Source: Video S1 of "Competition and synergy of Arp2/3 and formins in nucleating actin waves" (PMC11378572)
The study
The authors use cultured rat basophilic leukemia mast cells (RBL-2H3), whose ventral cortex is known to show recurrent actin waves, to ask how different actin nucleators behave within the same system. They image by TIRF microscopy, which shows only the part of the cell close to the coverslip, at 37°C.

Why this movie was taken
It is part of the basic description of the Arp2/3 complex, which nucleates branched actin. The live cell co-expresses GFP-Arp3 (a subunit of the complex) and LifeAct-mRuby (reports F-actin). Left panel: GFP-Arp3; middle: LifeAct-mRuby, both in inverted grayscale (darker means more signal); right: merge, Arp3 magenta and LifeAct green. The file opens on a whole cell and ends on a magnified region, so the view and play rate change (24x, later 12x real time). Frames are 3 s apart; the clock is printed in each panel and may restart with the magnified part. Scale bar 10 µm. No inhibitor is mentioned; whether antigen was added is not stated for this movie.

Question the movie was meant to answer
How are Arp3 and F-actin distributed at the ventral cortex over time, and how do the two signals relate in space and time?

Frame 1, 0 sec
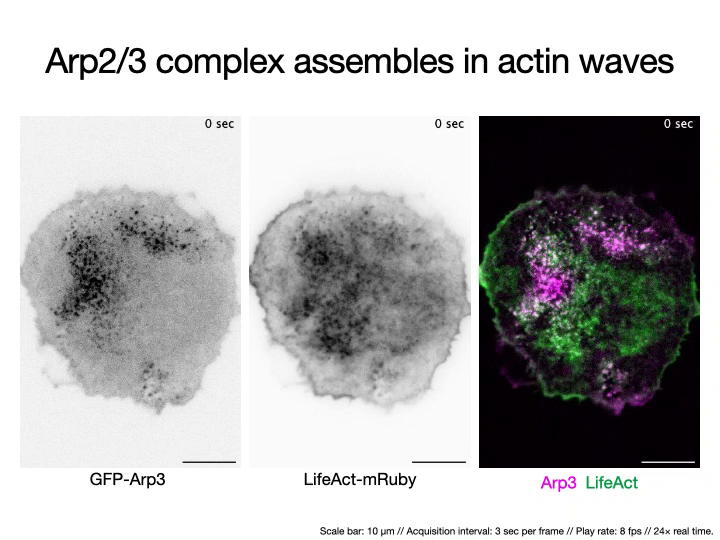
The ventral cortex of this mast cell is a thin actin layer beneath the membrane facing the coverslip, and TIRF restricts the view to it. Arp2/3, once activated by nucleation-promoting factors (in many cells N-WASP or WAVE, downstream of Cdc42 or Rac and phosphoinositides), binds existing filaments and starts branches. Disassembly then returns actin and Arp2/3 to the cytosol. In RBL mast cells the rhythm is thought to arise upstream, from Cdc42, N-WASP and F-BAR proteins with delayed negative feedback from actin (PMC5762918); N-WASP and actin waves continue when Arp2/3 is inhibited, and formins appear to contribute heavily (PMC10985548). The movie asks whether Arp2/3 joins these waves, and whether it rises before, with or after F-actin.

The cortex is already patterned. Arp3 is concentrated in dense puncta, probably small sites of branched nucleation, in a broad patch along one flank and an arc inside the neighbouring margin, with a few near another edge; much of the remaining cortex has only diffuse signal. F-actin is more widespread: it overlaps part of the Arp3 patch but extends into central cortex with few Arp3 puncta, and it lines stretches of the cell edge where Arp3 is weak. This partial mismatch could mean that neighbouring regions are at different stages of assembly and turnover, or that other nucleators maintain the Arp3-poor actin. One frame cannot show whether the patches travel or which signal leads.

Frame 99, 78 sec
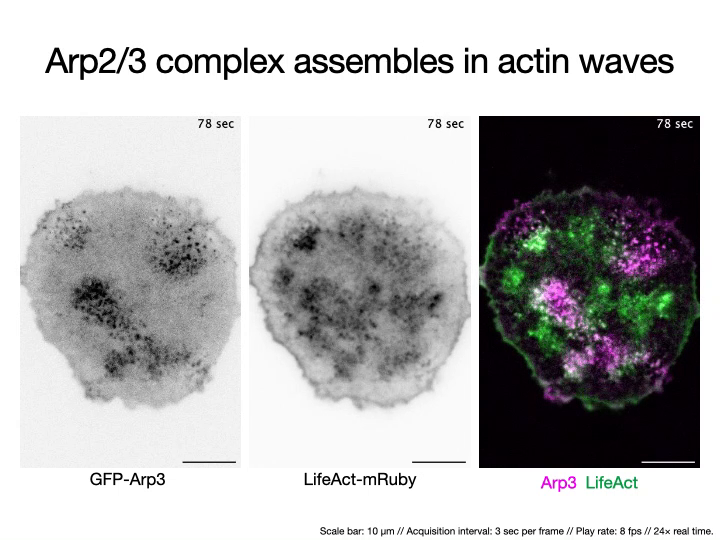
The mast cell's cortex is running recurrent waves, and Arp2/3 takes part in them. The Arp3 arc inside the margin sweeps inward at about 0.6 µm/s while a second Arp3 front runs inward from near the opposite edge. They meet across central cortex at 21–24 s and merge into one band; the meeting line fires only once and neither front passes through. Another pair meets on the right at about 57–60 s. Head-on annihilation is known for waves in these cells (PMC5762918) and implies that cortex just swept is briefly refractory.

Each Arp3 front enters actin-poor cortex. F-actin starts to rise there with Arp3 or within about 3 s, then keeps building as Arp3 fades, so the clear lag, roughly 3–9 s, lies in its overall course rather than its start. The puncta probably do not travel: complexes are likely recruited ahead and released behind, leaving filaments that outlast their nucleators.

Central-left cortex is Arp3-rich at 0, 36 and 78 s but depleted at 63 s, suggesting a return every 40 s or so. By 78 s several separate Arp3 patches have formed, each offset from neighbouring F-actin, so the waves do not share one fixed path. This favours different stages of assembly as the main source of the initial mismatch, though other nucleators could still sustain the trailing actin.

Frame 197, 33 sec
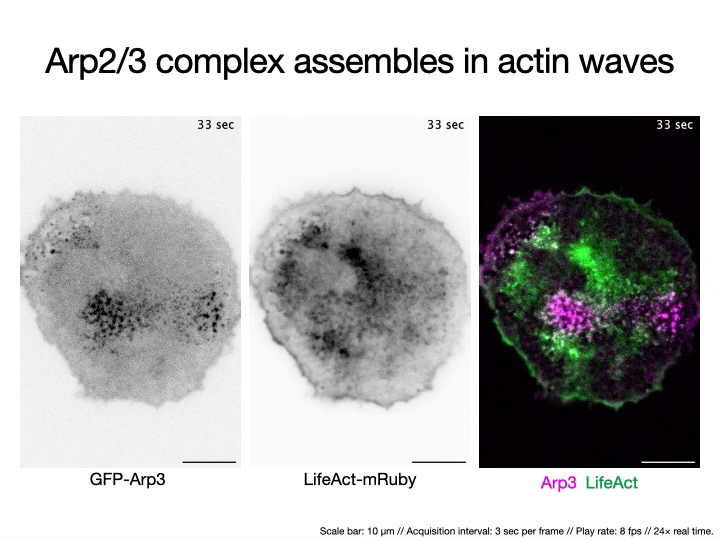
The mast cell keeps cycling its ventral cortex through branched nucleation, F-actin accumulation and turnover. Between 78 and 90 s, the central and upper Arp3 patches give way to F-actin on the same ground while Arp3 occupies adjacent cortex. Fronts from the upper and lower right meet by 87–90 s in one band; Arp3 then fades along its middle and persists longest at the right end, so this pair also appears to annihilate. By 105 s F-actin fills much of that newer Arp3 territory too, and Arp3 has thinned to sparse interior puncta and small clusters at the lateral margins. This repeats the Arp3-first order at several sites.

At 117 s Arp3 is back in three patches. One covers central-left cortex, about 39 s after its 78 s appearance, which strengthens the estimate of a roughly 40 s cycle. It lies just inward of the margin that held puncta at 105 s, so that wave may have started near the edge.

The clock then restarts in the same whole-cell view and closely reproduces the opening pattern, so this is almost certainly a replay: the current 33 s state precedes 78 s and is not another cycle. The replay again shows Arp3 in actin-poor cortex beside trailing F-actin.

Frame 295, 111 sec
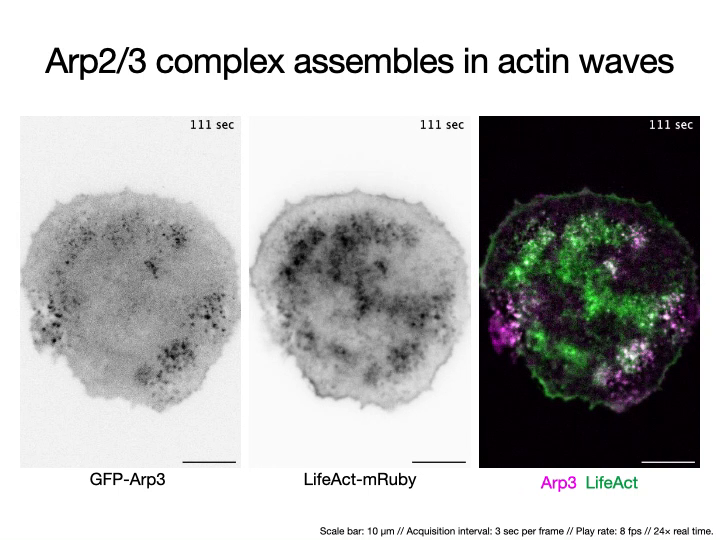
The mast cell restarts branched nucleation on the same ground about once per cycle. This stretch is the replay filling in unexamined moments, not another cycle. A central-left site rich in Arp3 at 33 s holds a compact Arp3 patch again at 69 s, inside an actin-poor clearing bordered by F-actin. Depleting the earlier network, or its inhibitors, probably makes the site excitable again. By 84 s F-actin occupies that clearing, while Arp3 lies in patches to either side. This suggests that the focus spread outward as a broken front, so not every wave need begin near the edge.

The front also seems to engage the plasma membrane. At 45–57 s the lower margin bulges with Arp3 and little LifeAct, and at 111 s the left margin does the same. Arp2/3 probably drives these small protrusions, with F-actin lagging as in the interior. By 111 s Arp3 is concentrated mainly near the flanks, while the interior retains F-actin from waves that have passed.

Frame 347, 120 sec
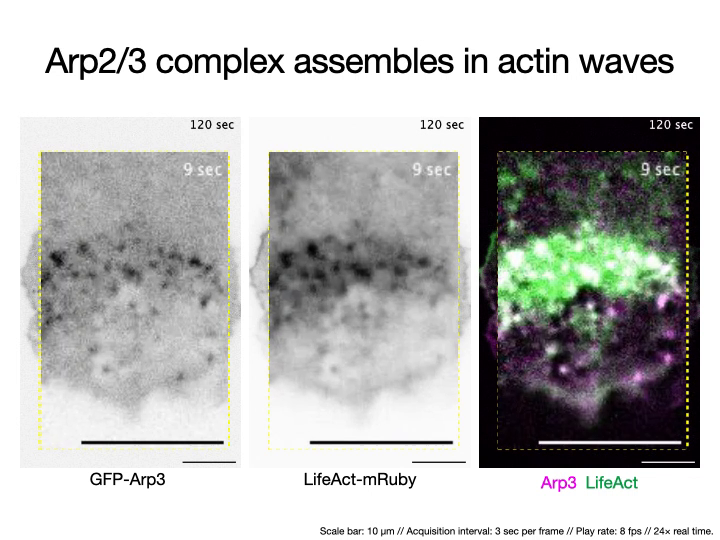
The mast cell's cortex launches another round of branched nucleation, and each patch shows the same internal order. By 117 s Arp3 from the left flank occupies cortex further inward; at 120 s F-actin overlaps its trailing, outer side while the inner side is still mostly Arp3. In the upper right interior, the small Arp3 cluster seen at 111 s has become F-actin-rich, with a new Arp3 patch beyond it toward the flank. That wave probably grew from an interior focus. Arp3 also appears at the upper and lower-right margins.

The whole-cell view then holds at 120 s while a magnified lower region plays on a restarted clock. From 0 to 6 s, Arp3 puncta appear across the cortex in a band. F-actin is densest at many of these puncta but also fills the cortex between them, and by 9 s it dominates the band. Filaments probably grow out from, or outlast, these discrete branching sites, so close overlap at puncta is compatible with Arp3 leading the wave as a whole.

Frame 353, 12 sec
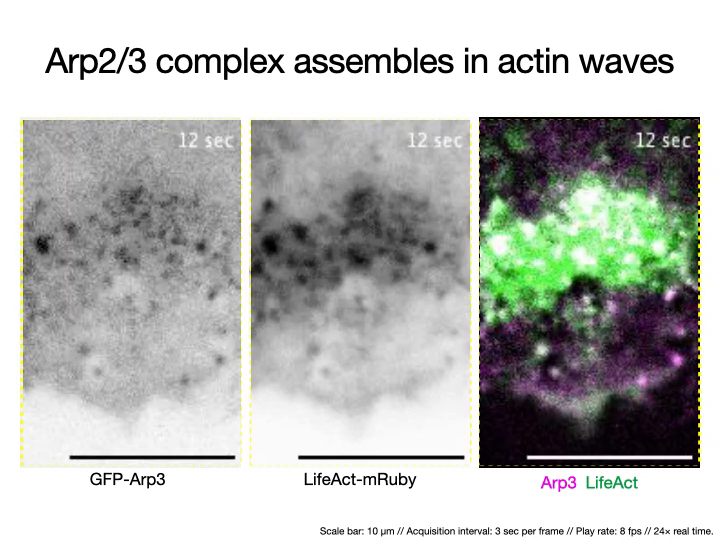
The wave advances by switching on new branching sites ahead of itself. Measured against the changing scale bars, since the view is still magnifying, its front moves about 1.5-2 µm inward at the centre in 3 s, similar to the earlier speed estimate, and less on the left. Fine Arp3 puncta now fill this newly invaded cortex. Three prominent puncta, at the left, centre and right, stay in place while the front passes beyond them, so they do not travel. This supports recruitment ahead and release behind.

F-actin is already dense among the new puncta, so any Arp3 lead here is too short to resolve at 3 s sampling, shorter than the lag of several seconds inferred earlier. The order is clearer in turnover: toward the cell edge many Arp3 puncta weaken while F-actin persists, and the rear border barely moves, so the actin band widens. Filaments probably outlast nucleation there. Arp3-rich, LifeAct-poor puncta near the lower-right margin remain outside the wave, perhaps a separate, more stable pool.

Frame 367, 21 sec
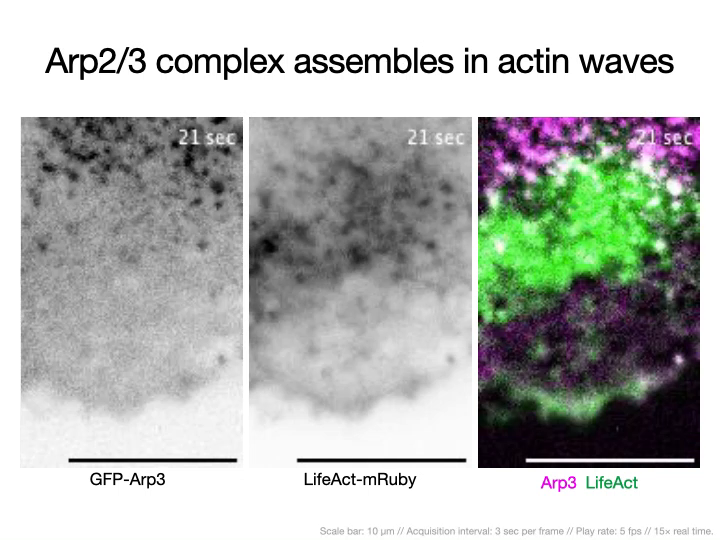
The wave runs into another one. Between 12 and 21 s, Arp3 puncta are recruited inward at roughly 0.5-0.6 µm/s until they pass beyond the magnified region, growing denser and stronger. The whole-cell view at the same clock times shows a front from the opposite side arriving, and the two merge just past the inner end of this region at about 21 s. At 18 and 21 s much of this cortex holds Arp3 with little LifeAct. F-actin does begin to rise there in the same 3 s as Arp3, but at the centre it gains far less than in the band behind, and on the left it builds slowly, so the band's inner border barely advances after 15 s. Arp3 thus leads in build-up rather than in its start. Why less F-actin follows where the fronts converge is unclear; competition for actin subunits is one possibility.

Behind the front, the three prominent puncta stay in place; Arp3 fades markedly at the left and centre while F-actin remains. Filaments thus outlast most nucleators at the same sites, although the actin band is itself beginning to thin. Inhibition probably ends Arp2/3 recruitment before disassembly catches up.

At the margin, the pointed protrusion shortens and its edge stays LifeAct-rich. Only one obvious Arp3-rich punctum persists near the lower-right margin, weakening my idea of a stable pool.

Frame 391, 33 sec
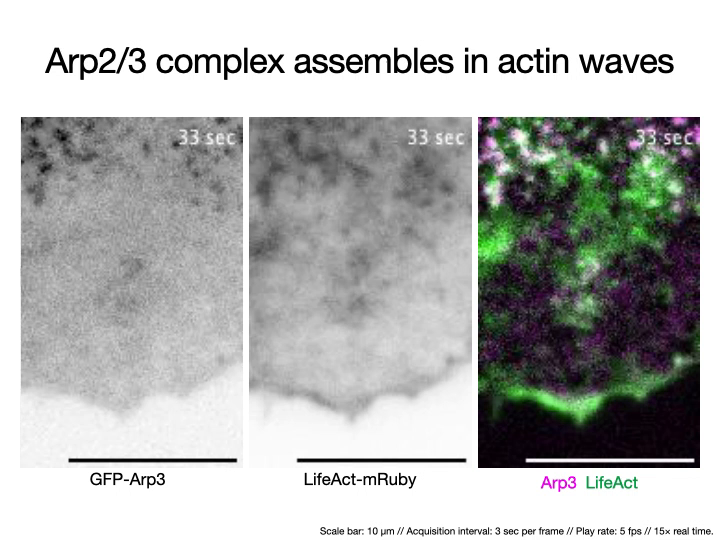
The cortex clears the old wave's actin and, where it has cleared, begins nucleating again. From 21 to 30 s the F-actin band shrinks from its rear and breaks into remnants, while diffuse Arp3 signal stays fairly even, so filament loss is likelier than membrane lifting from the coverslip. Further inward, cortex that was Arp3-rich and LifeAct-poor at 21 s gains F-actin as its Arp3 puncta thin by 33 s, repeating the earlier lag of about 10 s.

At 33 s two small, hazy Arp3 clusters appear in central cortex near the band's former rear, absent at 30 s. F-actin rises with them, so any lead here is under 3 s. The site had been swept by the wave roughly 30 s earlier, so it has probably recovered from inhibition; one frame cannot show whether a new wave will spread.

The margin sharpens into an Arp3-poor, LifeAct-rich rim with a renewed point, perhaps maintained by other nucleators or bundled filaments. The lower-right punctum loses most of its Arp3, further weakening the stable-pool idea.

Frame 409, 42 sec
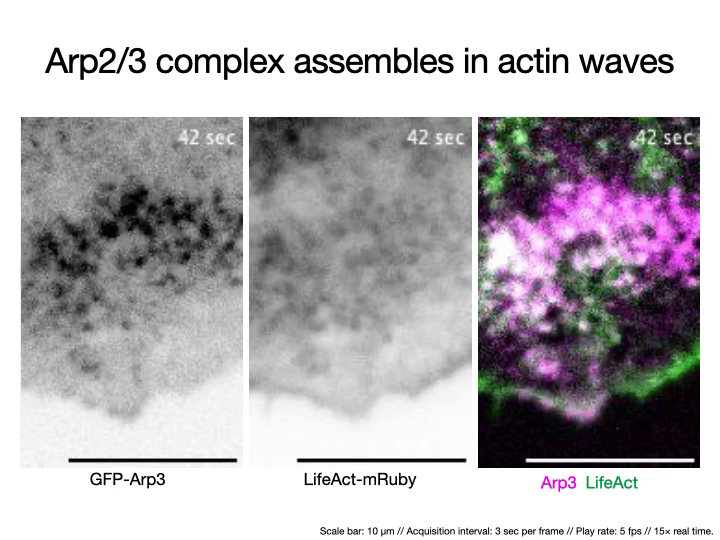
The two clusters seen at 33 s were the ignition site of a new wave, so this wave began inside the cortex rather than at the cell edge. By 36 s Arp3 puncta fill two patches together about 7 µm across. By 39 s they form a broken ring, and by 42 s a broad arc spanning the magnified region, its inward front moving at roughly 0.4-0.9 µm/s.

F-actin lags most clearly on the inner and right parts of the arc, which are Arp3-rich with little LifeAct, and overlaps more on the left. The origin behaves differently: both signals peak together at 36 s and decline together, Arp3 keeping about half of its rise at 42 s as scattered puncta, so filaments do not clearly outlast branching there. Delayed inhibition probably winds it down while neighbouring, recovered cortex is recruited.

The wave spreads unevenly: the lower-right margin stays Arp3-poor and LifeAct-rich. At 42 s, however, Arp3 appears along the pointed protrusion, which broadens as its LifeAct rim weakens. Branched nucleation may be remodelling that edge.

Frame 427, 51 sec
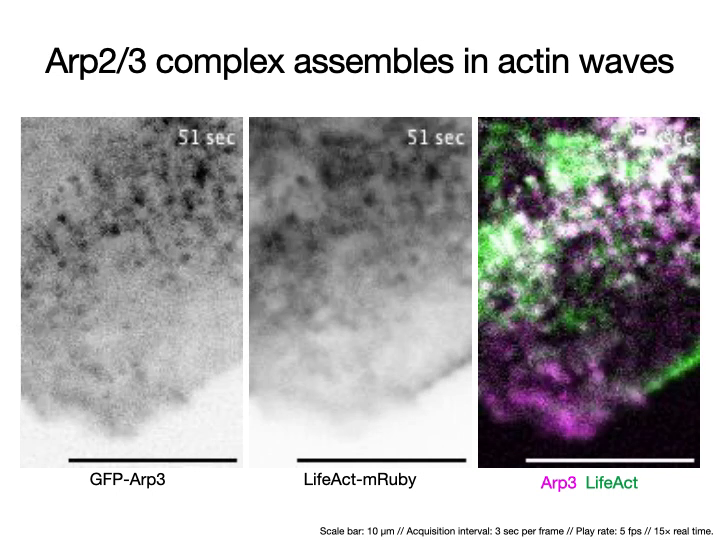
The wave moves from branching to filament accumulation as it leaves the magnified region. Inner cortex just reached by the front (about 0.5 µm/s) looks Arp3-rich with little LifeAct at 45 s, yet F-actin has already begun to rise there. By 51 s Arp3 has lost about a third of its gain while F-actin is still climbing. F-actin thus starts within about 3 s of Arp3, but it peaks several seconds later and outlasts it. The innermost-left spot that looks actin-dominated by 51 s already held F-actin before Arp3 came, so it is not a clean measure of the lag. Some puncta stay in place as the front passes, again favouring local recruitment and release.

At the margin, Arp3 lines the protrusion by 45 s, and the edge advances roughly 1 µm by 51 s as its LifeAct rim fades. Branched nucleation probably drives this extension, with sparse new filaments pushing the membrane. Arp3 also spreads sideways as the neighbouring LifeAct-rich rim shortens. An outward limb of the wave may have triggered this, but a separate edge event is possible.

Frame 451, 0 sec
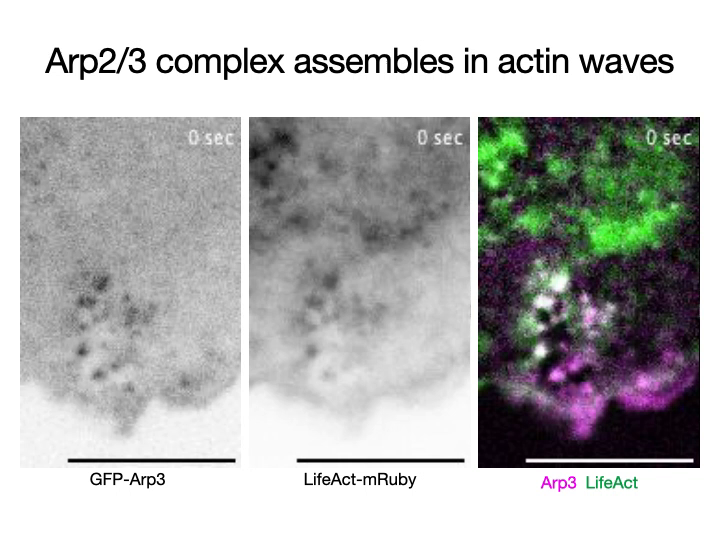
The wave's branching phase is ending while its actin network is still building. From 51 to 60 s Arp3 fades across the inner cortex to a few weak puncta, yet LifeAct grows denser and spreads between the former puncta, notably between 51 and 57 s. Existing filaments probably keep elongating after recruitment stops, though other nucleators could contribute. At the margin, the protrusion's tip extends almost 1 µm further by 57 s, then a flank draws back as Arp3 declines, leaving a narrow point. Just to its right, the edge that still had a LifeAct-rich rim gains Arp3 and pushes out its own small point from 54 s. Each edge extension is thus brief, like the interior wave, and they follow one another along the margin.

The clock then restarts with an abruptly different pattern, almost certainly a slower replay of the magnified sequence rather than the next cycle. At 0 s the earlier wave is only starting: a cluster of Arp3 puncta, mostly coincident with F-actin, sits in otherwise actin-poor cortex near the margin, while an older, Arp3-poor actin band persists further inward. The protrusion and neighbouring margin are Arp3-rich with little LifeAct, so this wave may have begun near the edge.

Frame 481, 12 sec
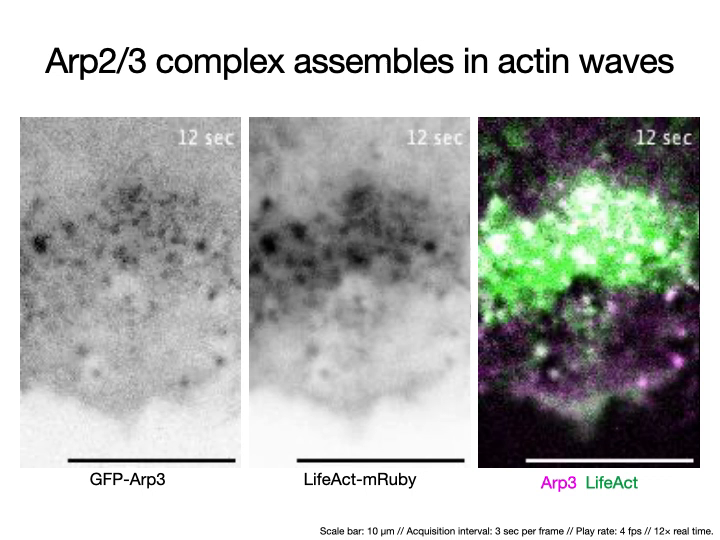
The wave switches on across the cortex faster than it moves inward, entering ground from which an older wave's actin is only just clearing. The clock confirms this is the replay, now at fixed magnification. Its front moves about 5 µm in 12 s, near the earlier 0.5 µm/s, but between 3 and 6 s the Arp3 puncta spread from a compact cluster across most of the magnified width. That exceeds 1 µm/s on the right, so many sites probably fired almost together rather than in sequence from one focus.

The Arp3-poor actin band fades from 0 to 6 s as the new band forms partly over it. Residual filaments may therefore contribute to the F-actin overlap I took to mean an unresolved Arp3 lead. The left flank gives little help: its hazy Arp3 looks LifeAct-poor at 3 s, but F-actin is already rising there in the same sample and simply stays high through 9–12 s after Arp3 peaks at about 6 s. The two start together within the 3 s sampling, and F-actin lasts longer.

Along the margin, Arp3 declines to scattered puncta and the protrusion becomes relatively LifeAct-richer, consistent with a brief burst of branching there.

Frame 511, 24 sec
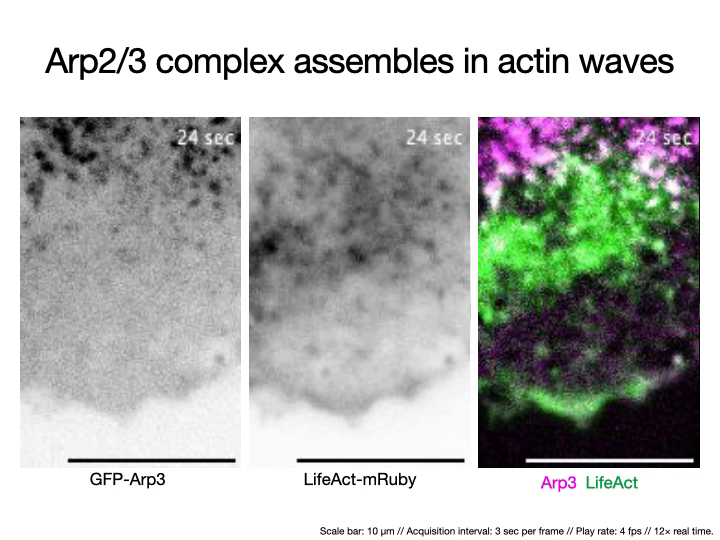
The wave splits into a branching zone and the ageing network behind it as it meets the front coming from the other side of the cell. At 12–15 s Arp3 puncta lie mostly within the F-actin band. By 18 s they stand ahead of it, and at 21–24 s, where the whole-cell view places the meeting of the two fronts, dense puncta fill the innermost cortex. LifeAct rises there from about 18 s, in step with Arp3's arrival, but only modestly at the centre and slowly on the left, so the visible F-actin border advances less than about 1 µm after 15 s. What lags is accumulation, not the start of assembly. Behind, F-actin thins from within as well as from the rear: by 24 s gaps have opened in it, so disassembly is probably patchy.

The margin now seems to follow the same sequence, more slowly. Arp3-rich at 0 s, it loses most Arp3 and gains a LifeAct-rich rim by 18–24 s as the protrusion shortens. I earlier suggested other nucleators for this rim; it could equally be filaments left by that branching burst, or compacted as the edge retracts.

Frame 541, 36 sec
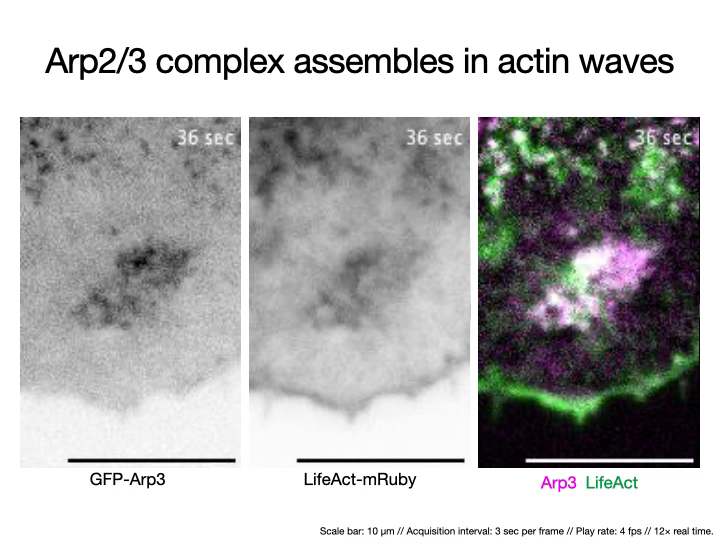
The cortex starts its next wave before the last one has finished, and the new wave shows its internal order within about 3 s. At 33 s the two ignition clusters contain at least as much F-actin as Arp3. One lies beside a remnant of the old actin band, which could supply mother filaments for Arp2/3 to branch from, but the other lies in largely cleared cortex. This refines my earlier note that nucleation restarts where the old actin has cleared: complete clearance does not seem to be required.

By 36 s the ground between the clusters is relatively F-actin-rich, while Arp3 with little LifeAct extends about 2-2.5 µm to the right of the upper cluster, faster than on the left. Overlap thus marks the origin, and Arp3 leads where the wave spreads; uneven recovery from inhibition could explain the bias.

Further inward, stationary puncta of the old wave go from Arp3-rich to F-actin-rich over about 10 s. The Arp3-poor margin sharpens its LifeAct rim, so it is not yet part of this wave.

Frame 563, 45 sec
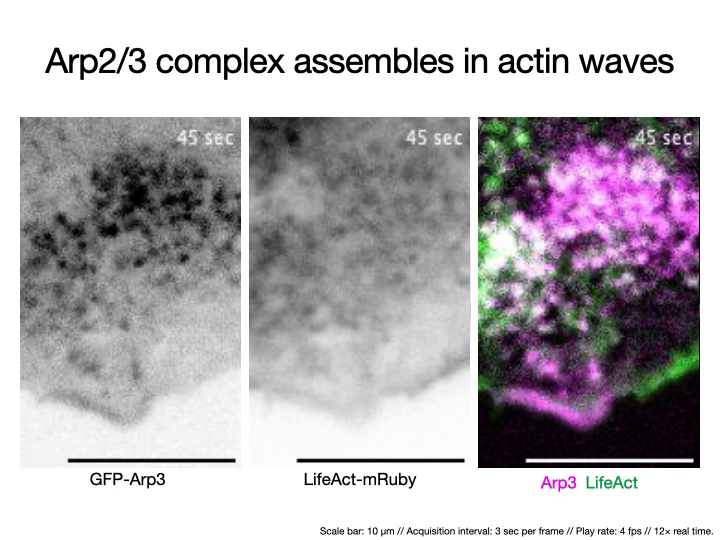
The new wave spreads outward as well as inward, which makes an outward limb the likelier trigger of the edge event, a question I had left open. From the ignition clusters, faint Arp3 reaches toward the margin at 39 s, and by 42 s Arp3 occupies both the cortex between them and the protrusion. Covering roughly 4-5 µm in 6 s resembles the wave's speed elsewhere. The lower-right cortex and its margin both remain Arp3-poor. At the protrusion, Arp3 strengthens by 45 s as the LifeAct rim fades and the edge broadens, so a sparse branched network probably replaces the older rim.

The inward front moves at nearly 0.9 µm/s from 36 to 39 s, then about 0.5 µm/s. It avoids the upper-left cortex, including an actin-poor pocket beside old F-actin, so clearance alone does not seem to restore excitability; lingering inhibitors could explain this. At the origin, scattered Arp3 puncta remain through 45 s while F-actin declines alongside them, so branching there winds down gradually and leaves no lasting network.

